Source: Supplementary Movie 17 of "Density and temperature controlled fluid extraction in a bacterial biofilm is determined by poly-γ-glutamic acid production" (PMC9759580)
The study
The authors place a 3 µl drop of B. subtilis (NCIB 3610 or mutants derived from it) on MSgg agar, a biofilm-promoting medium, let it dry, and film the first hours of growth to test how secreted products, cell density and temperature affect the young colony.

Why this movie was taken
It is one of two edited, annotated movies of the epsA-O deletion strain, which cannot make the matrix exopolysaccharide. It is unlabelled brightfield, filmed from below through the agar on an inverted microscope, so grey levels are not a reporter. It is a single panel showing part of one colony; printed labels mark the agar, the coffee ring (the dense rim of cells left by drying) and the lower density region inside it. Coloured arrows and text were added by the authors. The printed clock runs from 0 to about 500 min; some frames are repeated or held, so use the clock. Scale bar 500 µm. The temperature is probably 38 °C, but is not stated for this movie.

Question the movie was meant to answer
Without exopolysaccharide, how do the outer edge and the interior of the colony change over the first hours, where and when?

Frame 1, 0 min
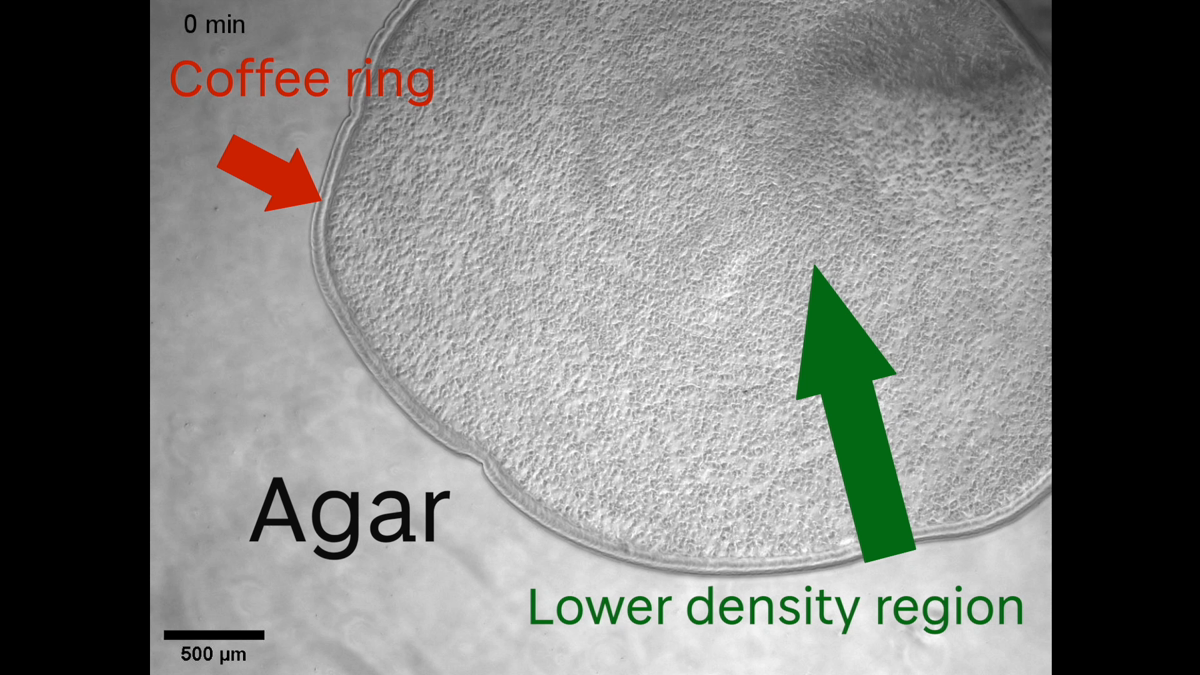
A population of Bacillus subtilis has just been stranded on MSgg agar by drying, and the cells must now grow using nutrients and water drawn from the gel beneath them. As a drop dries, outward flow carries cells to its pinned edge. Here they form a smooth, compact rim less than about 100 µm wide, enclosing an interior where a sparser cell layer looks grainy, probably small clusters separated by gaps. The deposit is uneven: a darker patch deep in the interior may be thicker, and the notched rim probably records where the drop's contact line stuck.

In wild-type biofilms, motile cells give way to chains of matrix producers that secrete exopolysaccharide, TasA fibres and the BslA surface coat. Exopolysaccharide binds cells together and draws water from the agar osmotically, which helps the colony swell and spread; secreted surfactin eases wetting of the surface. The epsA-O deletion removes the polysaccharide but not, in itself, growth, flagella or surfactin, so the movie asks what the rim and interior can still do without it.

At 0 min the pattern reflects drying more than growth: the boundary is sharp, no cell layer extends onto the surrounding agar, and a single still cannot show whether the cells are moving.

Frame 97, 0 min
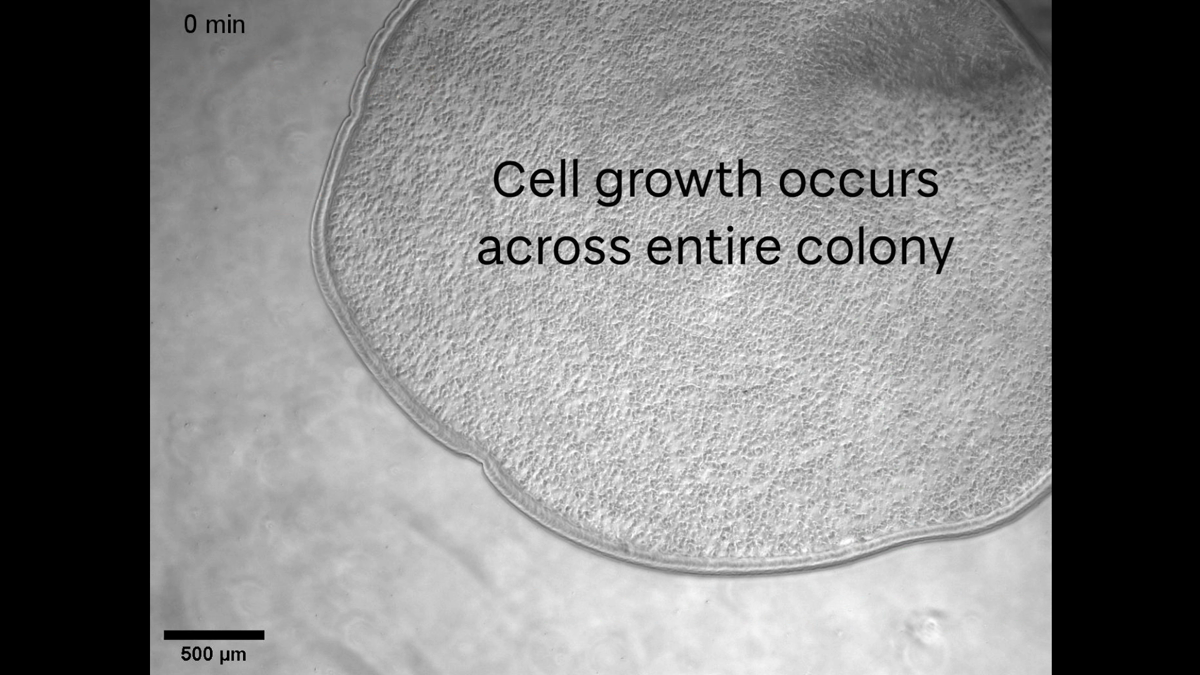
The colony has not changed, because the clock still reads 0 min and the same moment is being held: the rim, its notch and the grainy interior are all as they were. This says nothing about whether cells are dividing or swimming.

The authors' caption, that cells grow across the entire colony, is therefore a statement about what follows, not something visible yet. It is plausible, since a freshly dried layer is thin and every cell lies close to the agar that feeds it, with air above, so neither rim nor interior should be starved at first. In older, thicker colonies, growth often becomes concentrated near the edge as nutrients and oxygen run short inside. If growth is general here, the gaps between interior clusters should fill in while the rim thickens or pushes outward, and losing exopolysaccharide would not by itself prevent division.

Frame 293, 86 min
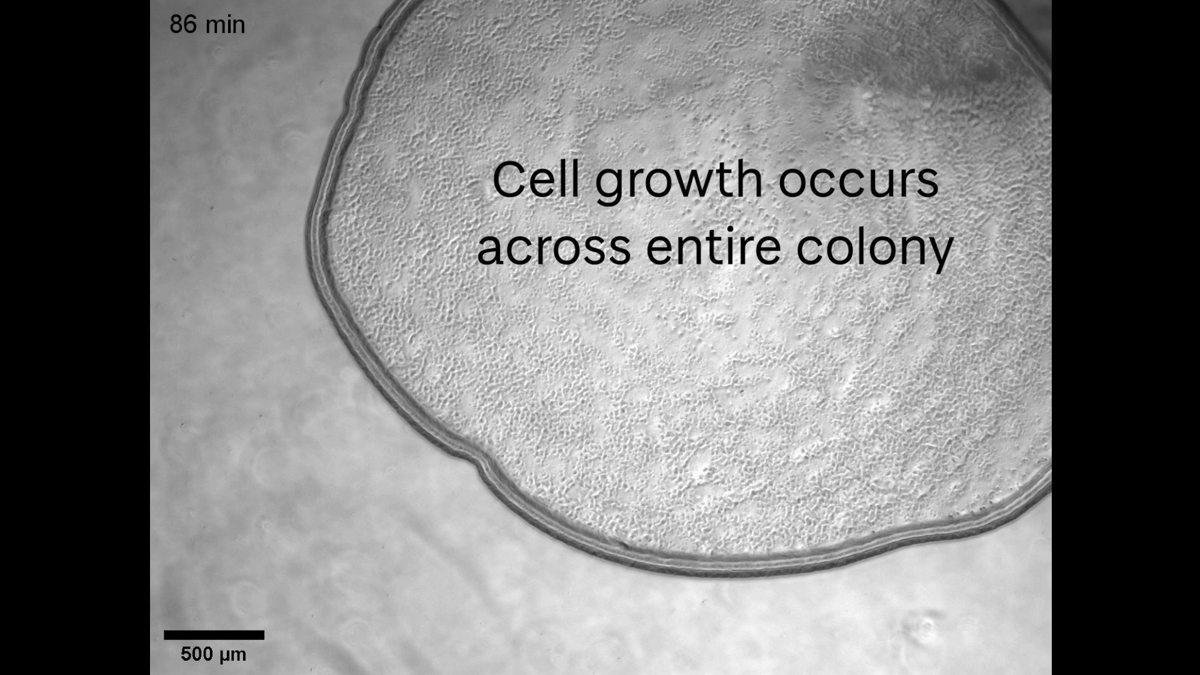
The interior cells have grown until they fill their layer, and have probably begun piling into a second. The deposit changes little for about 30 min, perhaps a lag as cells adjust to MSgg. From about 44 min the gaps between clusters close, from the periphery toward the centre: by about 70 min the layer is smooth near the margin, by about 80 min over most of the interior, and at 86 min the centre still has gaps. By then a new, finer mesh covers the parts that filled first. In other bacterial colonies, cells crowded in a full monolayer are pushed upward by the pressure of growth, which would explain this second texture; rearrangement by swimming or wetting is also possible.

The rim, already dense, darkens from about 58 min, consistent with thickening, but its outer edge advances only some 25 µm. Growth is therefore general, as the caption says, and needs no exopolysaccharide, but so far it yields filling and probable thickening rather than much spreading. Filling from the margin inward fits a denser deposit toward the rim rather than a difference in growth rate, though the movie does not separate the two.

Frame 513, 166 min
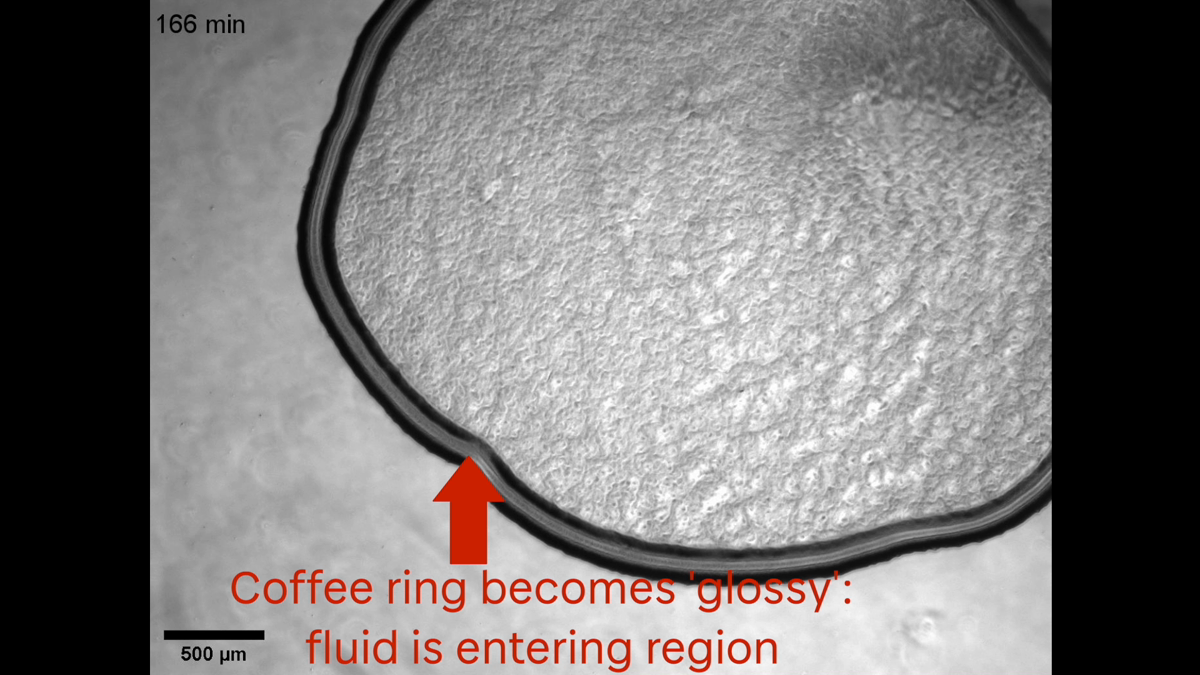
The densest part of the colony, the coffee ring, has flooded with fluid while the interior is still only thickening. Until 148 min the ring broadens and darkens slowly and its outer edge roughens, as expected of crowded growth. Between 148 and 164 min both flanks turn nearly black and the edge smooths, leaving a paler crest: a rounded, liquid-covered ridge whose steep sides bend light away. Since 86 min the ring has widened from about 120 to 200 µm, inward as well as outward, but its outer edge has advanced only about 45 µm.

The water probably comes from the agar, drawn by osmotically active products that accumulate fastest where cells are densest. Exopolysaccharide cannot be the cause here; surfactin, which this strain should still make, could help wetting. Cell texture does not visibly move yet, even in the ring.

The interior meanwhile probably builds in layers. Its mesh smooths a second time at about 112–130 min, again margin first, and almost everywhere about 42 min after the first filling; in places a weaker third smoothing follows some 20–25 min later. A population that doubles about every 42 min would complete a second and then a third layer at just these intervals. Coarser mounds then appear, without the ring's gloss.

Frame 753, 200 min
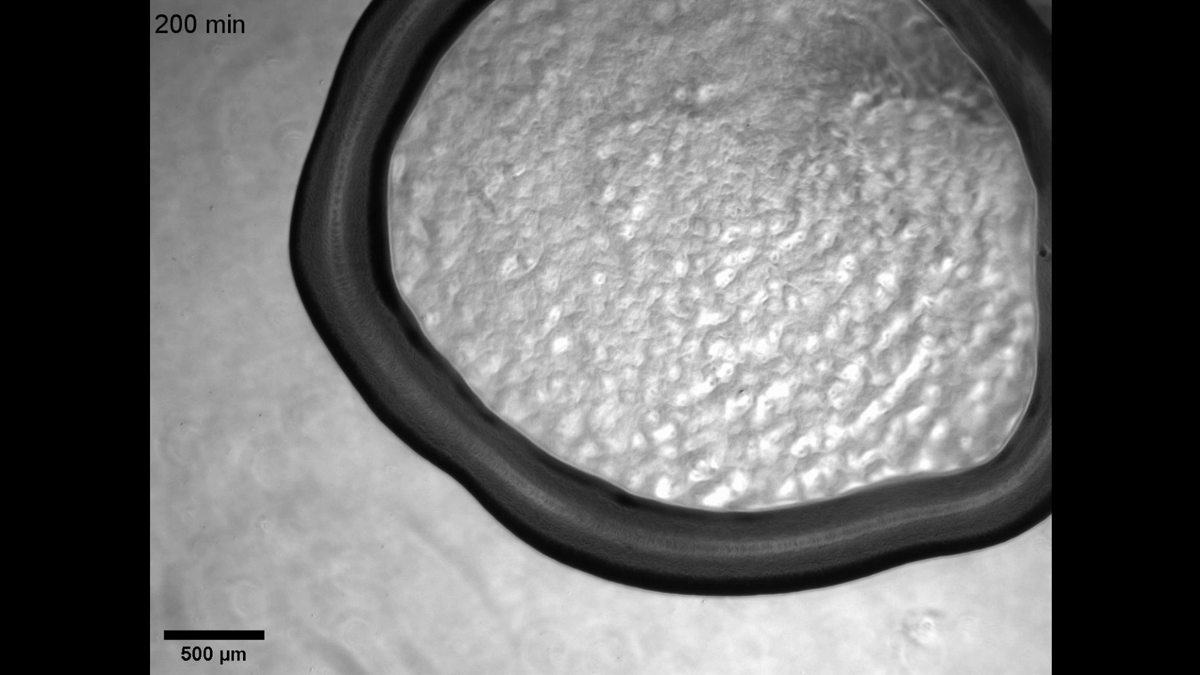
The fluid-filled coffee ring is now spreading inward over the cell layer while its outer edge stalls on the agar. Between 166 and 200 min the ring widens on its left flank from about 200 to 500 µm, some 260 µm of it inward and only about 45 µm outward. The inner front speeds up, from roughly 3 µm/min before 178 min to about 10 µm/min by the end, whereas the outer edge is essentially still from 196 min.

Inside the ring the cells have begun to move. From about 182–190 min its fine texture is replaced between views 2 min apart, while the unflooded interior keeps every clump in place. Swimming or flow could do this, and single cells are not resolved, but cells in the new fluid are evidently not held together, as expected without exopolysaccharide.

The lopsided spread suggests the fluid wets the moist cell layer more readily than bare agar, perhaps helped by surfactin. Because the front crosses existing cells, it need not be driven by division. A continuous front favours flow from the ring; local flooding as each zone reaches a threshold remains possible. Surface tension probably rounds off the rim's notch.

Ahead of the front, interior mounds coarsen and soften, consistent with continued thickening or early wetting.

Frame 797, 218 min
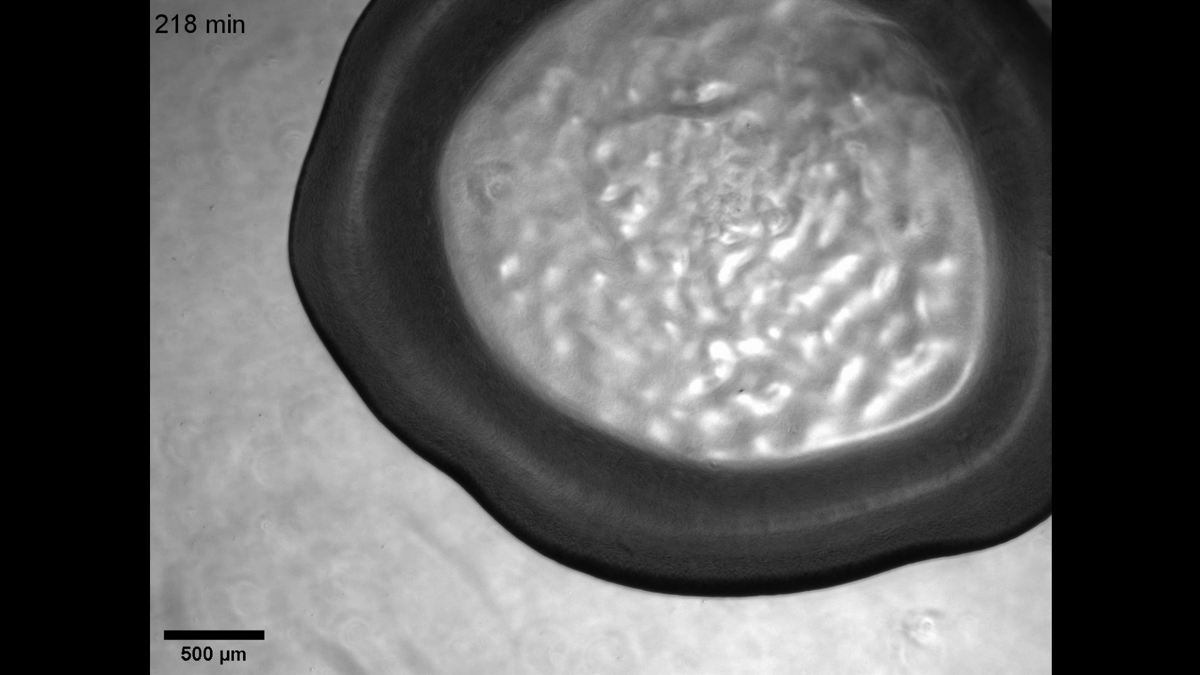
The interior is now probably being wetted ahead of the visible ring, so the colony is flooding from its margin toward its centre. Between 200 and 218 min the ring widens from about 500 to 750 µm on its left flank, almost all of it inward at a fairly steady 14 µm/min, so the front's earlier acceleration has levelled off. The outer edge stays pinned on the agar.

Ahead of the front, the interior's fine mesh disappears first near the ring and then deeper in, leaving soft, broad mounds; by 218 min fine grain persists mainly in a central patch. A thin liquid film filling the gaps between mounds would smooth it this way and now seems likelier than thickening alone, though new growth could contribute. Landmark clumps stay nearly in place as the front nears, so the cell layer is being covered rather than pushed aside. The ring's crest shifts inward and its inner boundary softens, consistent with a lower, gentler slope as fluid spreads. Whether that fluid flows from the ring or rises locally from the agar remains unresolved.

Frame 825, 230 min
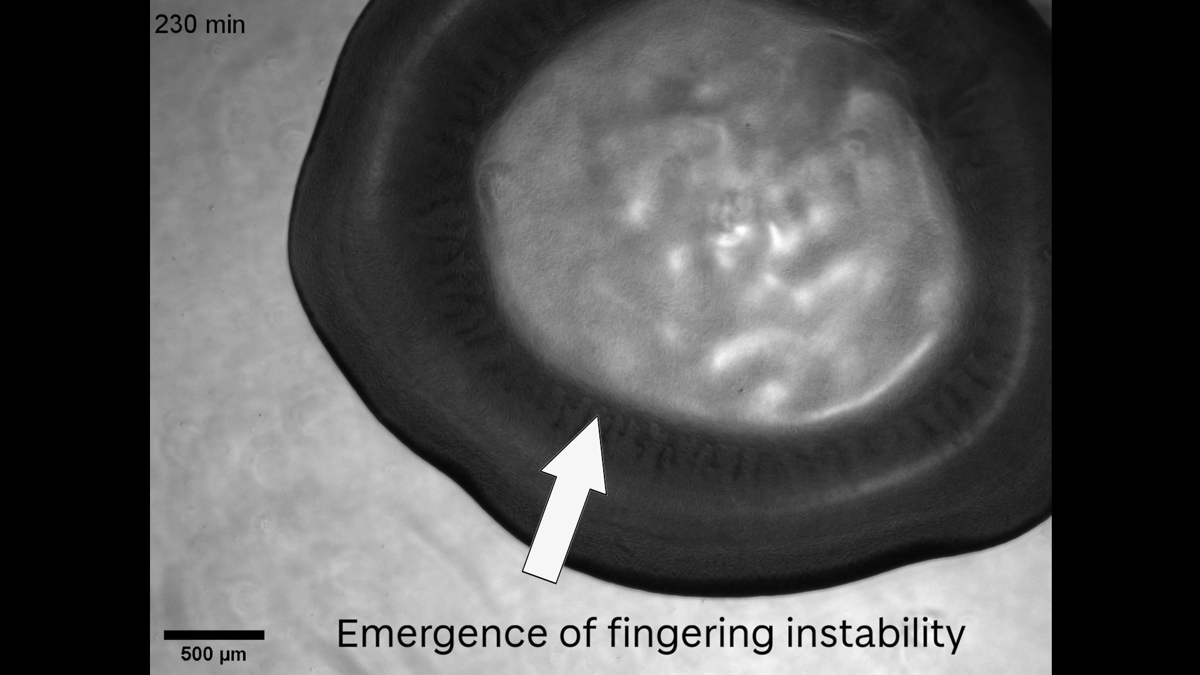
Cells in the flooded ring are being gathered into radial streaks, the authors' fingering instability. Faint at about 222 min, these dark streaks appear almost together around the ring's inner slope by 224–226. By 230 min they are sharper, roughly 100 µm apart and 100–200 µm long. Darkness suggests more cells, though ripples in film thickness could look similar.

The inner front stays smooth and still advances about 15 µm/min, so the fingers form behind it within the fluid rather than by its leading edge breaking up. They appear too fast for division to build them, suggesting that submerged cells are loose enough to be carried by flow or to swim, as expected without exopolysaccharide. A surfactin gradient pulling fluid along its surface could drive this; so could cell-dense fluid sinking, as when oxygen-seeking B. subtilis form plumes in shallow liquid cultures. The movie does not yet decide.

The interior mounds merge and fade, supporting continued wetting ahead of the front, while the outer edge stays pinned.

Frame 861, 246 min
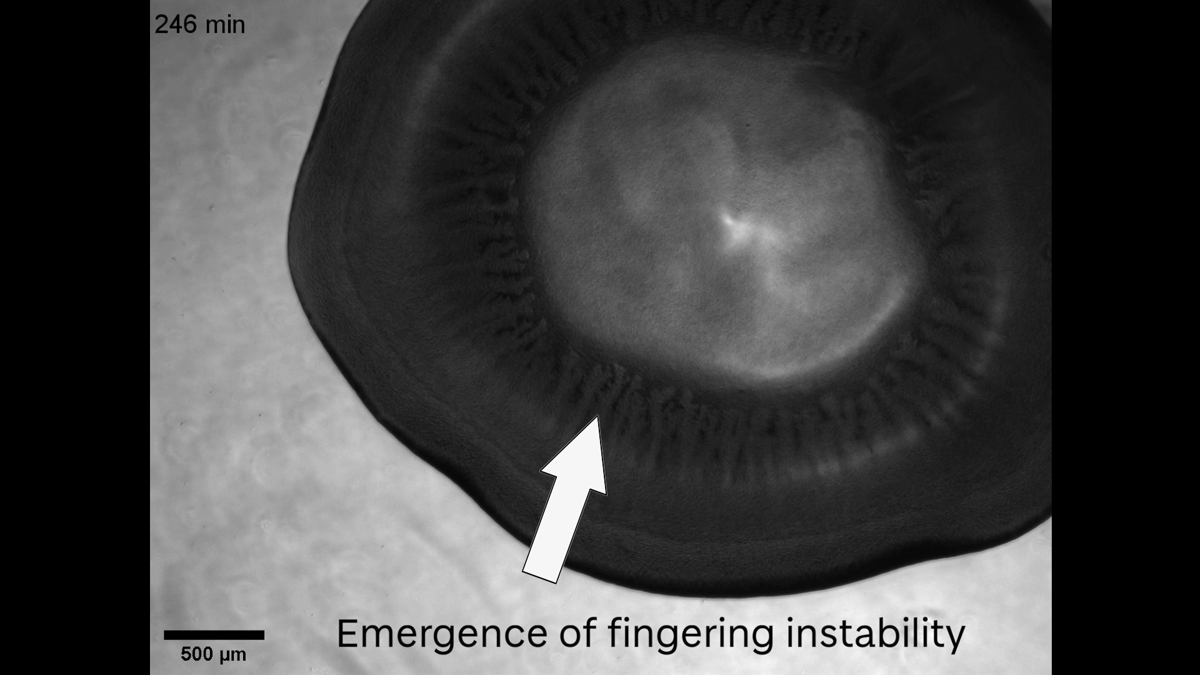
The fingers are lengthening inward with the flooding front, so the flow that gathers cells into streaks now acts over a wide radial band. They were 100–200 µm long at 230 min and reach roughly 300–500 µm by 246, still about 100 µm apart, with ragged, forked inner ends just behind a smooth front. Around the lower right, they also cut the ring's pale crest into stripes.

The front advances about 13–16 µm/min while the outer edge stays pinned. Streaks that follow the slope favour flow along the film, perhaps driven by surfactin, over sinking plumes, which in other work usually need deeper liquid. The movie does not exclude cell swimming.

Inside the front, the mounds fade and two central bright patches merge into one, probably the last dip in a surface that fluid is levelling. The interior also darkens, consistent with a thicker layer, though altered refraction could contribute.

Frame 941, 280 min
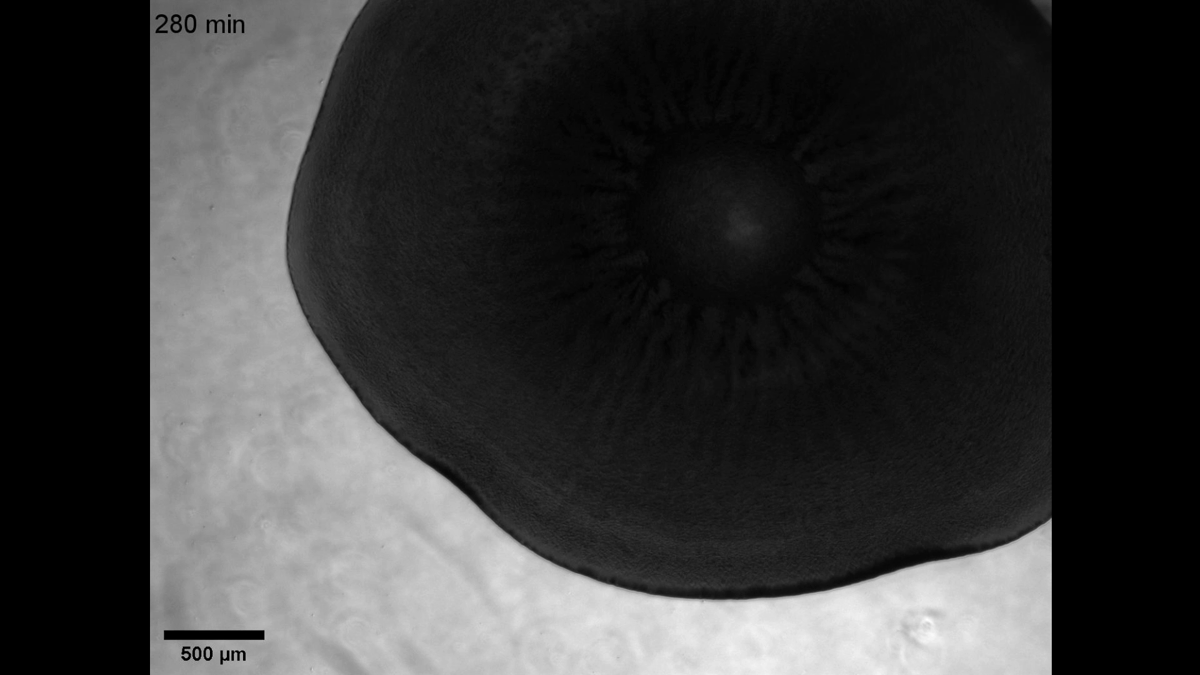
The flooding front is closing on the colony's centre, carrying the fingered band with it. The unflooded centre shrinks from roughly 1.9 to 0.9 mm across, so the front still advances about 15 µm/min while the outer edge remains pinned. The central area also becomes rounder, as expected if surface tension smooths a continuous film.

The fingers keep a spacing of roughly 100–140 µm although their circle has halved, so their number falls by about half and neighbours must merge or die out; forked inner ends are where some probably join. Each streak, once formed, holds its place around the ring for 8 min or more, growing at its inner tip and fading at its outer end into finely grained cell layer. The band therefore travels while its streaks do not drift sideways. The finest grain, by contrast, is rearranged within 2 min just behind the front and again outside the fingers. Cells or fluid therefore redistribute behind the front, as expected without exopolysaccharide to bind them. Lobed pale tongues alternate with the dark streaks, so film thickness may contribute as much as cell density.

The colony darkens strongly while the agar stays bright, most of all in the inner fingered zone, and the crest disappears. Inward transport, continued growth and altered refraction could all contribute. The dark outer margin thins, consistent with a gentler edge slope as fluid moves inward.

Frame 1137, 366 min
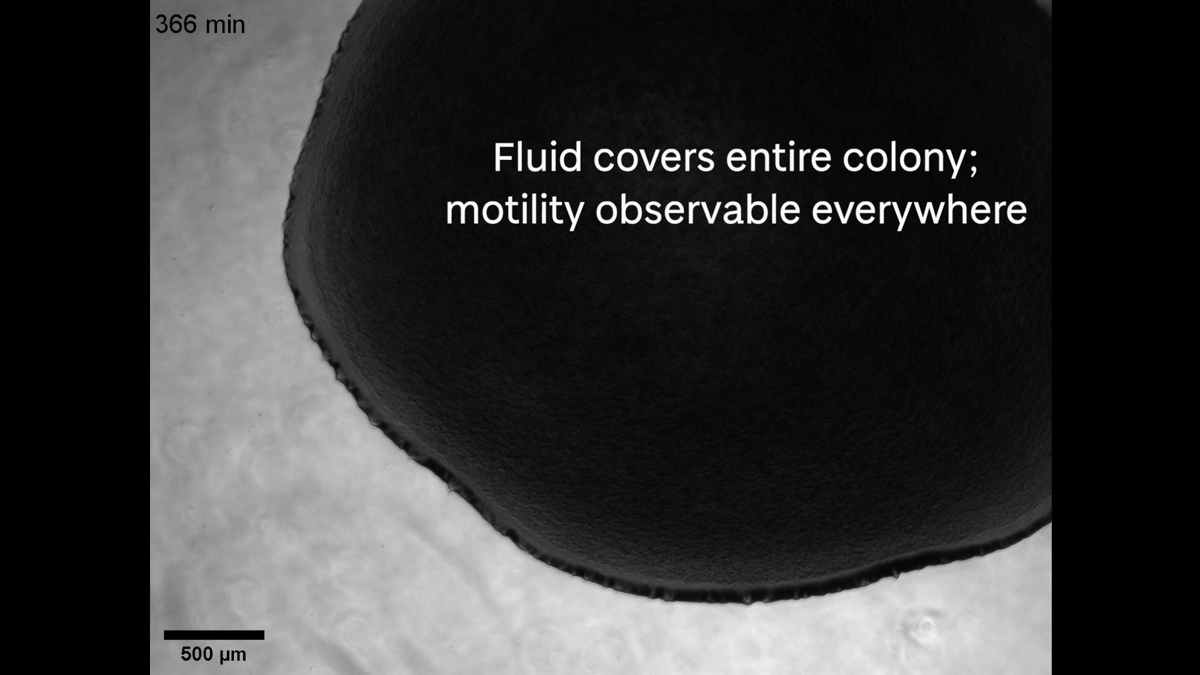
The fluid film has closed over the colony's centre, turning it into one continuous wet dome of stirring cells. The last unflooded area, 0.9 mm across at 280 min, is about 0.35 mm at 288 and gone by about 292, so closure speeds up to 40 µm/min or more from the earlier 15. Surface tension pulling a shrinking hole shut, or an already wet centre, could explain this.

The fingers last until the film closes, meeting at the centre as a star at about 290–293 min, and then disappear within some 5 min. Their loss with the front supports flow down a film or surfactin gradient, since sinking plumes might have persisted. Fine grain that is wholly replaced between views 2 min apart now fills the colony, except for a narrow strip at its margin. This fits the authors' report of motility everywhere, though flow could contribute and individual swimmers are not resolved. The very dark centre pales while the outer interior darkens, as expected if stirring spreads cells back outward while growth continues.

Small bumps roughen the edge, faintly from about 330–338 min, and spread along most of it by 366 as the dark margin thickens again. The edge advances only about 20 µm, so accumulating cells and fluid are probably beginning to unpin it locally.

